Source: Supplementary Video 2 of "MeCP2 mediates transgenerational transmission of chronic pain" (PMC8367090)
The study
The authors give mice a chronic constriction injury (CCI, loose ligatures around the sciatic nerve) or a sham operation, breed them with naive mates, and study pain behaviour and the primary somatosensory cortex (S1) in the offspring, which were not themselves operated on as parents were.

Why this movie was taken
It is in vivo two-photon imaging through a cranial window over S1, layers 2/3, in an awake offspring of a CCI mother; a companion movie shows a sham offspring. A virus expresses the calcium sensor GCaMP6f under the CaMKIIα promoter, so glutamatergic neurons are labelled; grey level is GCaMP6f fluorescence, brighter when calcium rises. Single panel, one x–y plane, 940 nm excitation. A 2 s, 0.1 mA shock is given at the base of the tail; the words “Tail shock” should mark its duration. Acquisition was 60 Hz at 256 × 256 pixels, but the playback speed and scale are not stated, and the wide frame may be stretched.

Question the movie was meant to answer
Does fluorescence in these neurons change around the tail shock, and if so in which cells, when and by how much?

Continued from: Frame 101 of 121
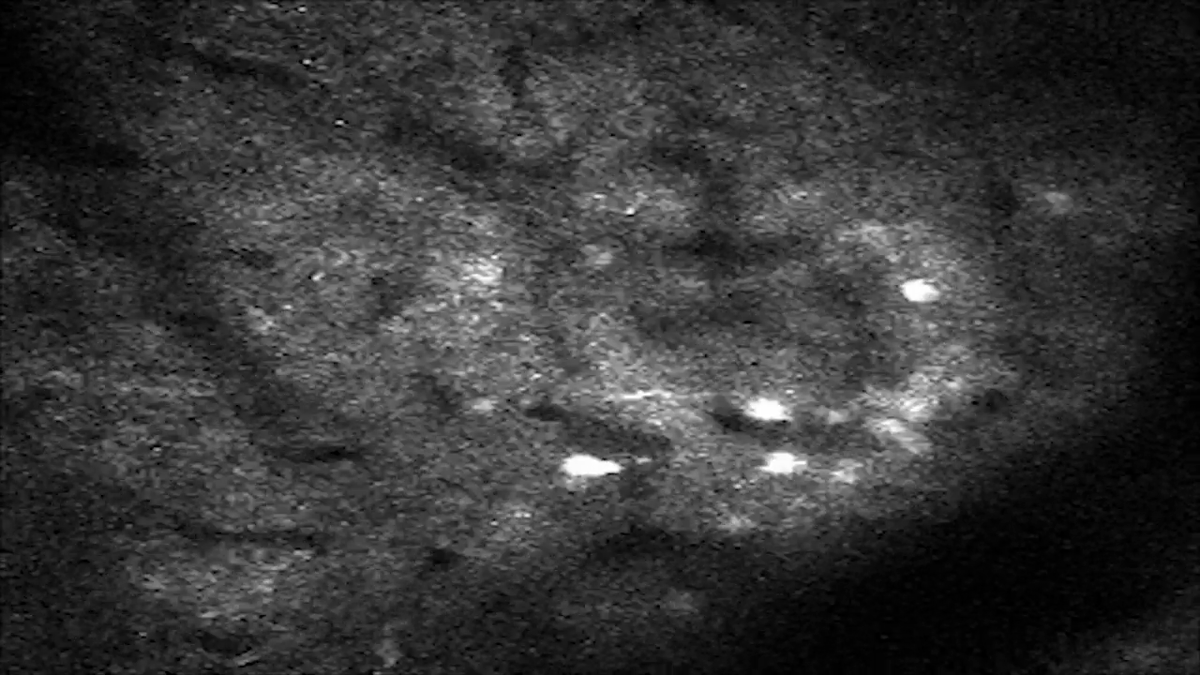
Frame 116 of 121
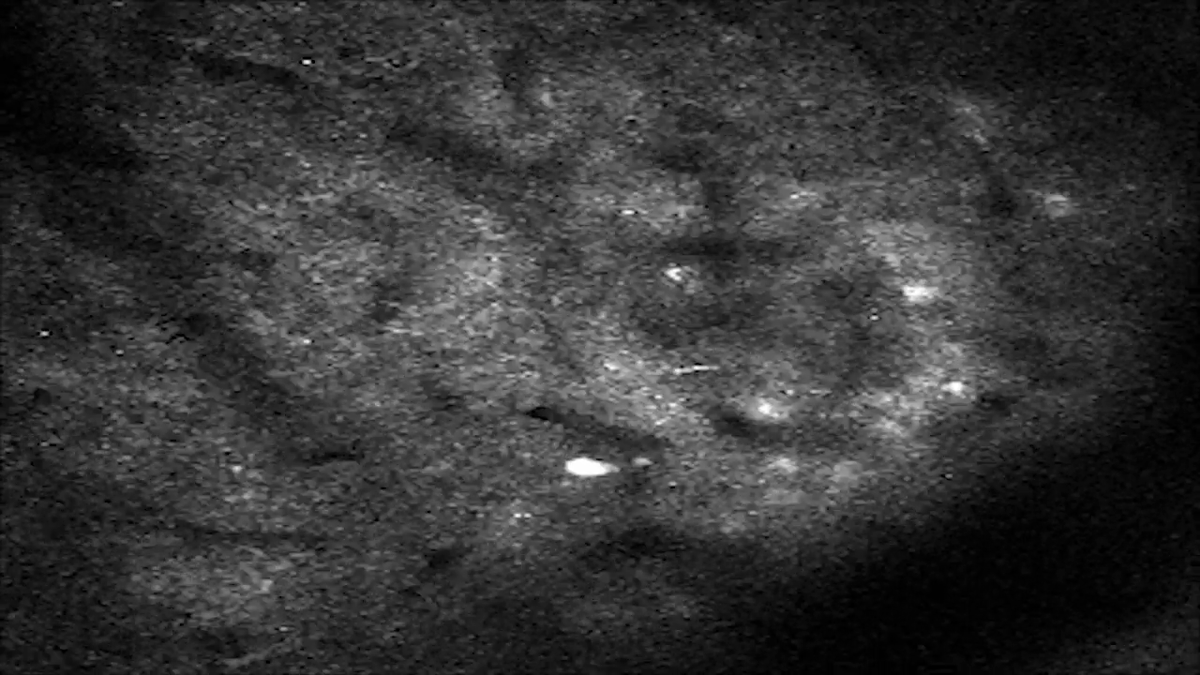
The excitatory network is returning to sparse, isolated firing as the last of its prolonged post-shock activity drains away. Two chain-side cells and the far-margin neuron fade in place, the former gradually and the latter mostly at the end, so their persistence was probably elevated calcium more than abundant sensor. One neuron near the dark margin stays saturated; it may still be firing or hold more sensor.

Against this decline, a faint neuron beyond the far-margin cell flares with short processes, then dims over several steps. A second, toward the top of the patch, lights slightly later with a process that disappears before its cell body. A rise within one step and a slower fall, with nearby vessels almost unmoved, favour separate bursts followed by calcium clearance over refocusing. As the first flares, the neuropil on its side of the field brightens by roughly 10–30% and falls back in the next step, while the opposite side hardly changes. A small local event therefore probably recruited some neighbouring processes. Both bursts otherwise resemble the pre-shock transients, so they are probably spontaneous, though a late shock effect cannot be excluded. A thin process and small spots appearing last could be activity or a slight plane shift.

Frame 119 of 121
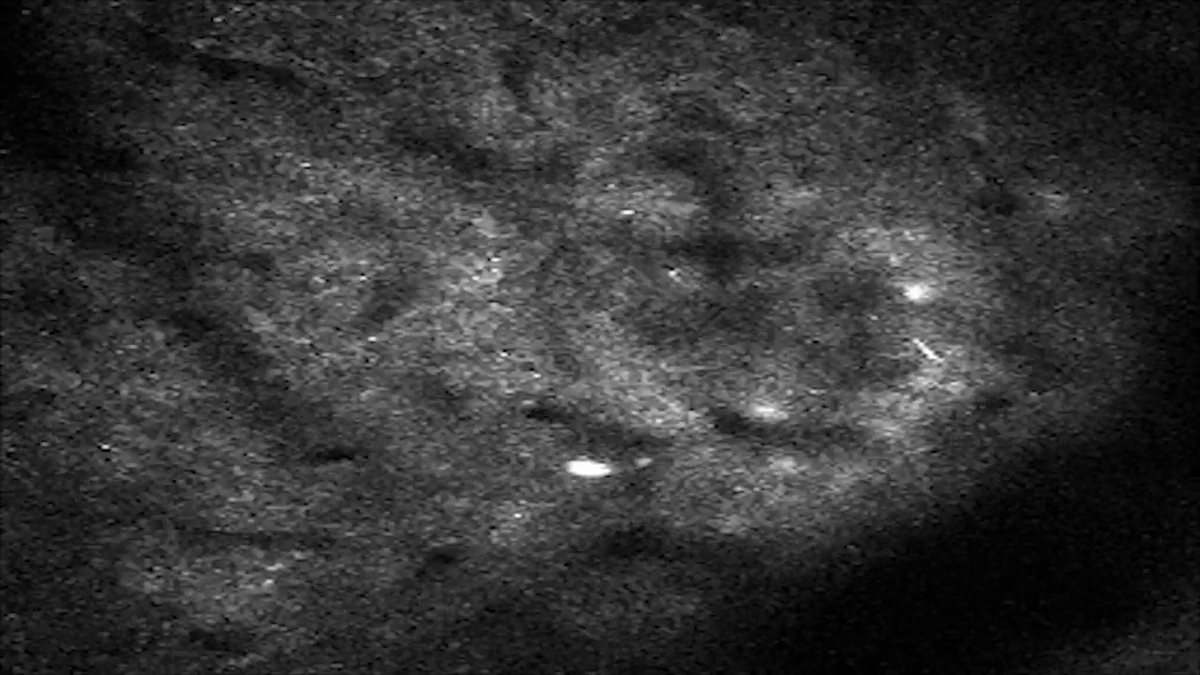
The excitatory network stays near its pre-shock state, with sparse, brief signals over an even, dim neuropil whose mean fluorescence is within a few per cent of where it began. The thin process and small spots that appeared last have faded or gone, and a different short, straight process lights up between the far-margin neuron and the chain. It is probably a dendrite segment filled with calcium by spikes from a cell body out of plane, or by local synaptic input. However, a vessel beyond the far-margin neuron shortens and another above the patch changes outline, so a slight plane shift may simply have swapped one process for another.

One chain-side cell and the faint neuron beyond the far-margin cell dim in place, as expected from clearance. The neuron near the dark margin remains almost saturated. It sits at the compact spot of the first frames, which had faded well below this level before the shock, so raised calcium is more likely than abundant sensor alone. With no renewed neuropil rise, the shock-associated recruitment looks largely reversible, though whether it is inherited needs the sham comparison.

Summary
Excitatory neurons in layers 2/3 of S1 receive touch and noxious input through the thalamus and layer 4, and they excite one another. Their spikes admit calcium, which GCaMP6f reports. The file holds each picture for about three frames, so it contains about 40 distinct pictures and change within a step is unresolved; times are frame numbers. From frames 1 to 43 the network fired sparsely, with a few neurons rising and fading alone, two of them just before the label, which spans frames 44–52. At frame 50, the last labelled picture, the lower field slipped slightly and brightened by about 10–20%, probably as the mouse moved. At frame 53 many cell bodies, dendrites and much of the neuropil brightened together. Activity stayed high through frame 68, with a second wave at 65. From frame 71 dendrites dimmed, then cell bodies; mean fluorescence levelled off at frames 74–83 while a few cells rebounded around 83–86. By frame 101 about four cells remained strikingly bright, and by frame 119 mean fluorescence and vessel pattern were close to those at the start. Recruitment was therefore largely reversible, probably through slowing spikes and calcium removal.

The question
Largely yes. Mean fluorescence was steady before the shock (varying by 1–2%), rose about 75% by frame 53 and 80% at frame 56, was half recovered near frame 73, and was within a few per cent of baseline by frame 119. The neuropil roughly doubled in the patch but rose about 1.4-fold in the lower left. The hub, the chain, the far-margin neuron and many scattered cells take part; their own peaks cannot be given because they saturate. The tissue also slid, by up to about a third of a cell body, and crept back, so some cells entered or left the plane and counts are unreliable. Refocusing alone is unlikely, because many cells stay bright in place at frame 86, when over half of that slide had reversed. The rise began in the last labelled picture. If three pictures span 2 s, that is over a second after onset. In the sham movie, however, the label spans seven pictures, so the two time bases differ or the labels are loose.

The sham offspring also moved during its shock, sliding further sideways, but its mean fluorescence rose only about 27%, with no comparable flash. This fits stronger recruitment in the CCI offspring, but it is one animal each, at different brightness and baseline activity. It cannot separate pain from arousal or movement, nor establish a maternal effect.

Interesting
First, activity outlasts the shock. The decline from frame 53 to 101 takes about 11 s on this movie's label, or about 5 s on the sham movie's. Either is longer than GCaMP6f usually needs to decay. Recurrent firing or lingering arousal could sustain it; I am moderately confident. Unsaturated imaging with electrophysiology, movement and pupil tracking would test this.

Second, the bright neuron near the dark margin at the end sits where the compact spot was in frame 1. That spot lost over half its excess before the shock, yet stays near saturation from about frame 65 to the end, when the vessels again match. Abundant sensor alone would not do this, so it probably keeps firing or clears calcium poorly. Recording its spikes, with a co-expressed red reference protein, would distinguish these.

Third, recovery is patchy. At frames 80–86 the chain's outer cells and one small neuron beside the hub rebound, while other cells around the hub fade. The site at the chain's outer end that burst alone at frame 17 is among those that rebound, so excitability may differ from cell to cell as much as between local subnetworks. Confidence is low because the plane shifts. Repeated shocks with volumetric imaging and motion correction, then targeted optogenetic silencing, would test it.

